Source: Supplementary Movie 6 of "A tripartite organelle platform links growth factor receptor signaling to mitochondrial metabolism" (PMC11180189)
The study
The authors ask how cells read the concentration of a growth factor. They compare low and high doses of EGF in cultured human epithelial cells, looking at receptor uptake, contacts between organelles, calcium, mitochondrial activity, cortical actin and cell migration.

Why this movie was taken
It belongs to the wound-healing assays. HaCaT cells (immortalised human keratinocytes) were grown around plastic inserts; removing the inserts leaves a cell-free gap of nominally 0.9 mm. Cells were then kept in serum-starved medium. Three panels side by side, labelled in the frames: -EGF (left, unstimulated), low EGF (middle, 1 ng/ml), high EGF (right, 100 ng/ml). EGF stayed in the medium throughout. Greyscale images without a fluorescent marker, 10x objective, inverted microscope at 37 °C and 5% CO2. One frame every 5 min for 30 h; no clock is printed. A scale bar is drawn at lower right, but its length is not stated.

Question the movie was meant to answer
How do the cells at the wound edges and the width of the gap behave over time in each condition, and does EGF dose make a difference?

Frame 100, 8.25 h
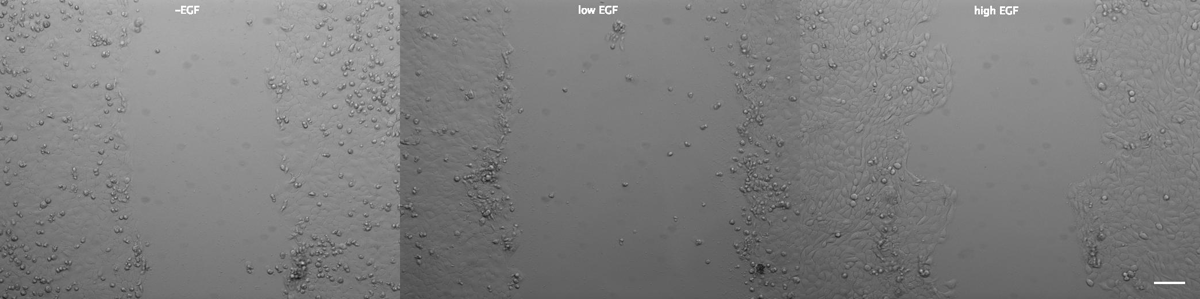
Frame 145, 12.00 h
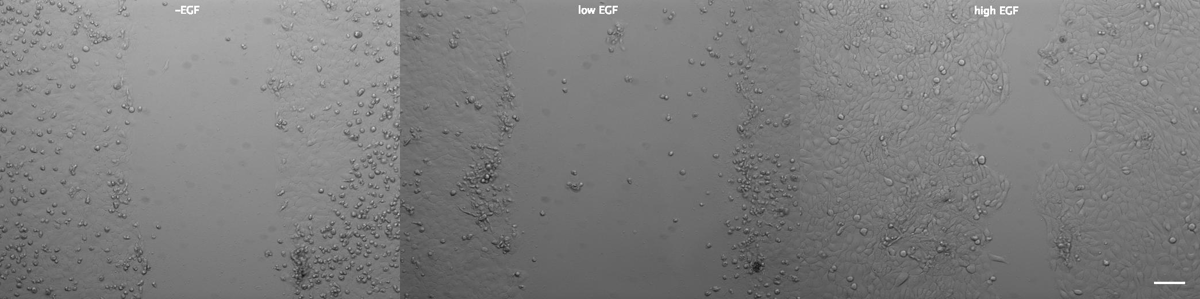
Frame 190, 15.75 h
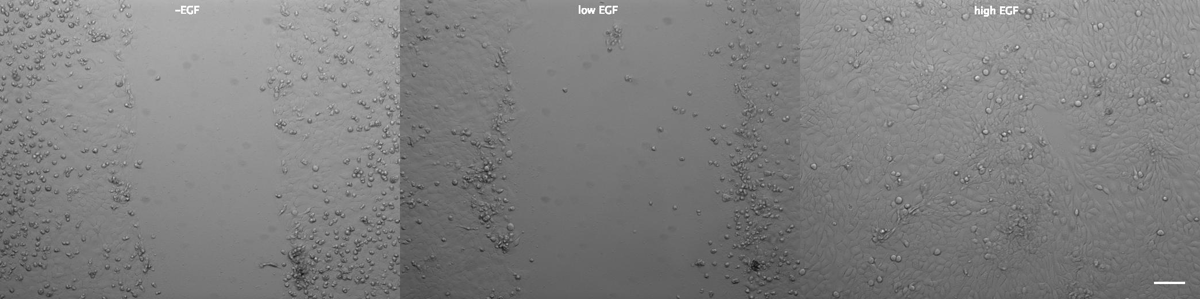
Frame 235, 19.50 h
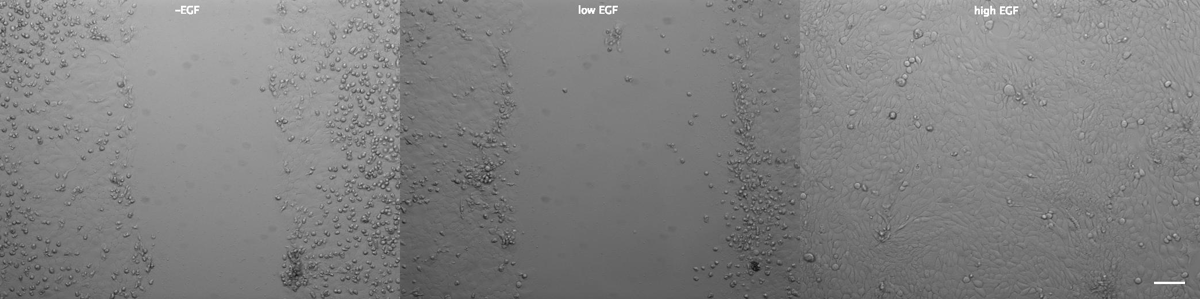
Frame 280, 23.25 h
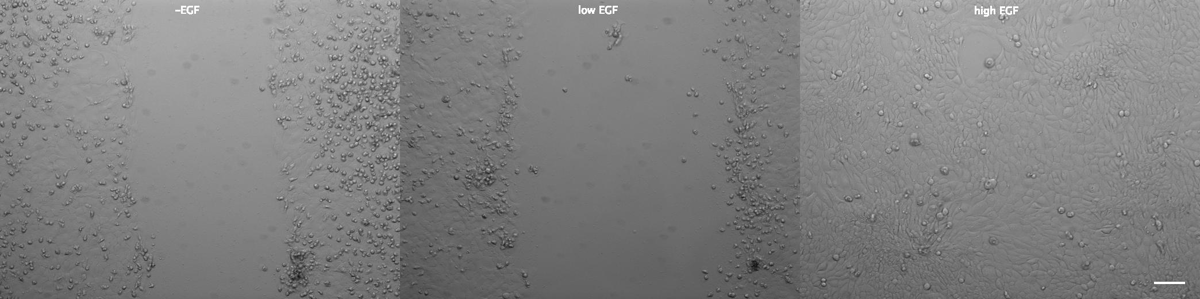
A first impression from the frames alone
The far keratinocyte sheet reverses at closure and is carried away from the wound it was closing. Seen: two opposing sheets advance toward each other. The far sheet then slows, halts at about 12 to 13 h and reverses; by 15.75 h the seam and most of both sheets travel toward the far side, and by 19.5 h most of the field does. Known: a simple closure model predicts that facing fronts stop by contact inhibition and that the seam stays put. Inference: the near sheet may repolarise its neighbour through new junctions, or a mechanical imbalance or pre-existing flock polarity may be resolved in favour of the larger or faster sheet. The background describes only edge movement and gap width, so a winner-takes-all outcome is not accounted for. It also means the seam position cannot be used to score each edge's advance.

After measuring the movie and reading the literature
One healing cell sheet turns, then is carried
In the single high-EGF wound filmed, two keratinocyte sheets did not stop where they met: the right-hand sheet had already begun to turn sideways along the wound before contact, and afterwards the whole visible layer flowed on in the left-hand sheet's direction for many hours.

This is one wound. No replicate, wider field, nuclear count or perturbation was available, so cause is untested.

Removing an insert leaves two HaCaT sheets facing each other; the simple expectation is that they advance, meet and stop. In the high-EGF panel they do not. The first reader saw the far (right) sheet halt, reverse and be carried off by its neighbour. The reversal is real, but the sequence differs.

Velocimetry shows both sheets moving inward at 5 h (near +9, far -12 px/h). The far sheet later became rightward in 13 of 13 rows across its inner columns, its kymograph tracks bend back, and 3 of 4 tracked objects went left and then right. By about 17 h the whole field runs rightward at 15-22 px/h. Drift is excluded: anchored knots stay put inside the moving layer, the sheets move in opposite vertical directions at once, and the unstimulated and low-dose panels are motionless after about 8 h.

The far sheet never halts, however. From 9 to 13 h its speed rises from 8 to 16 px/h, because it turns to slide down along the wound while the near sheet tilts up. This sideways turn is clear at 11-12.6 h, while the gap is still an unbroken channel; bridging comes between 12.75 and 13.0 h. Contact cannot have started the turn. Whether leftward motion had also reversed before contact is unsettled, as two settings disagree. Strong rightward flow comes 1.4 h or more after bridging, only weakly seam-first.

I infer that EGF-driven flocking frees each sheet's direction from the wound, and that coupling after contact then aligns them. Against a simple version: a similar downward bout at 7-9 h had faded by 10-11 h, and the far sheet's order, low at 9-11 h, had recovered before contact, so I cannot say what picks the winner. A density or width mismatch, or a larger swirl outside the view, remains possible; my texture proxy for density is weak.

The paper reports only front speed, gap width and closure. Its '24 h' outline looks like movie frames 145-151, about 12 h, so absolute speeds may be off twofold.

The ingredients are known. Colliding MDCK sheets reverse, and denser or wider ones displace neighbours; high-EGF or serum-woken HaCaT sheets flock over millimetres without wounds. What is left as new is the opposed sliding before contact, seen once. It also warns that the seam's later position does not record how far each edge advanced.

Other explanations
1. Displacement by a denser or wider sheet (PMC9276766), about 20% as main driver. For: one-way boundary motion for many hours after contact. Against: a coarse texture count showed no clear difference (near 72.8-76.9, far 76.7-77.9 extrema per 1e4 px2 at frame 110), but it is not validated on nuclei and sheet widths are out of view. It does not explain the sideways turn before contact.
2. A larger flow outside the view (swirl or well-edge flow) carried both sheets, contact irrelevant, about 15%. For: near up and far down fits one clockwise swirl; the lag of at least 1.4 h between bridging and strong carriage; weak seam-to-back ordering. Against: rightward surge does follow closure. Not excludable.
3. Contact alone repolarises the far sheet from the seam, about 8%. For: net x reversal is established only around or after bridging. Against: the sideways turn began about 1.5 h before bridging, at the back.
4. Stage drift, focus, splice or loose cells carried by medium: about 2%.

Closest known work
Nearest: PMC9276766 (opened), MDCK sheet collisions. Equal sheets symmetrically reverse velocity after contact; wider/denser sheets displace narrower/less dense ones, boundary moving 15-20 h. Same: post-contact reversal and one sheet displacing an identical neighbour. Differs: cell type, no EGF, density-driven. Left as new: the opposed sideways turning of the two sheets before contact, in one EGF-treated keratinocyte wound.
PMC6131553 (opened): quiescent HaCaT woken with serum, EGFR-dependent migration coordinated over millimetres, mean peak 37 um/h, no wound edges. Same: cells, receptor, flocking. Differs: no colliding fronts.
PMC12866692 (opened): starved confluent HaCaT flock at high EGF (1/10/100 ng/ml tested). Differs: no colliding sheets in passages read.
PMC9371707 (opened): tension-driven HaCaT sheet displacement on exit from quiescence; no collision in passages read.
PMC13404738 (abstract only): millimetre gap closure and fluidization in other cells.

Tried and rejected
First PIV script returned nothing; rerun in faster form. Camera dust as plate-fixed mark rejected: identical in all panels. Per-row contact times by texture threshold were noisy (row 60 gave 17.5 h although its sheets had met), so only the connected-channel test was used. Template tracks of far-sheet objects: one never tracked, two stopped at about 15 h, one ran to 20 h. Texture-based density comparison inconclusive. 'The less ordered sheet loses' was weakened: far-sheet order recovered before contact. 'The reversal spreads from the seam' was narrowed: x 260-360 turned almost together and out of order. 'Net x reversal before contact' dropped: two PIV settings disagree. Apparent far-edge retreat at the last open hole not used, since a sloping edge moving down could mimic it. Further searches gave no closer match.

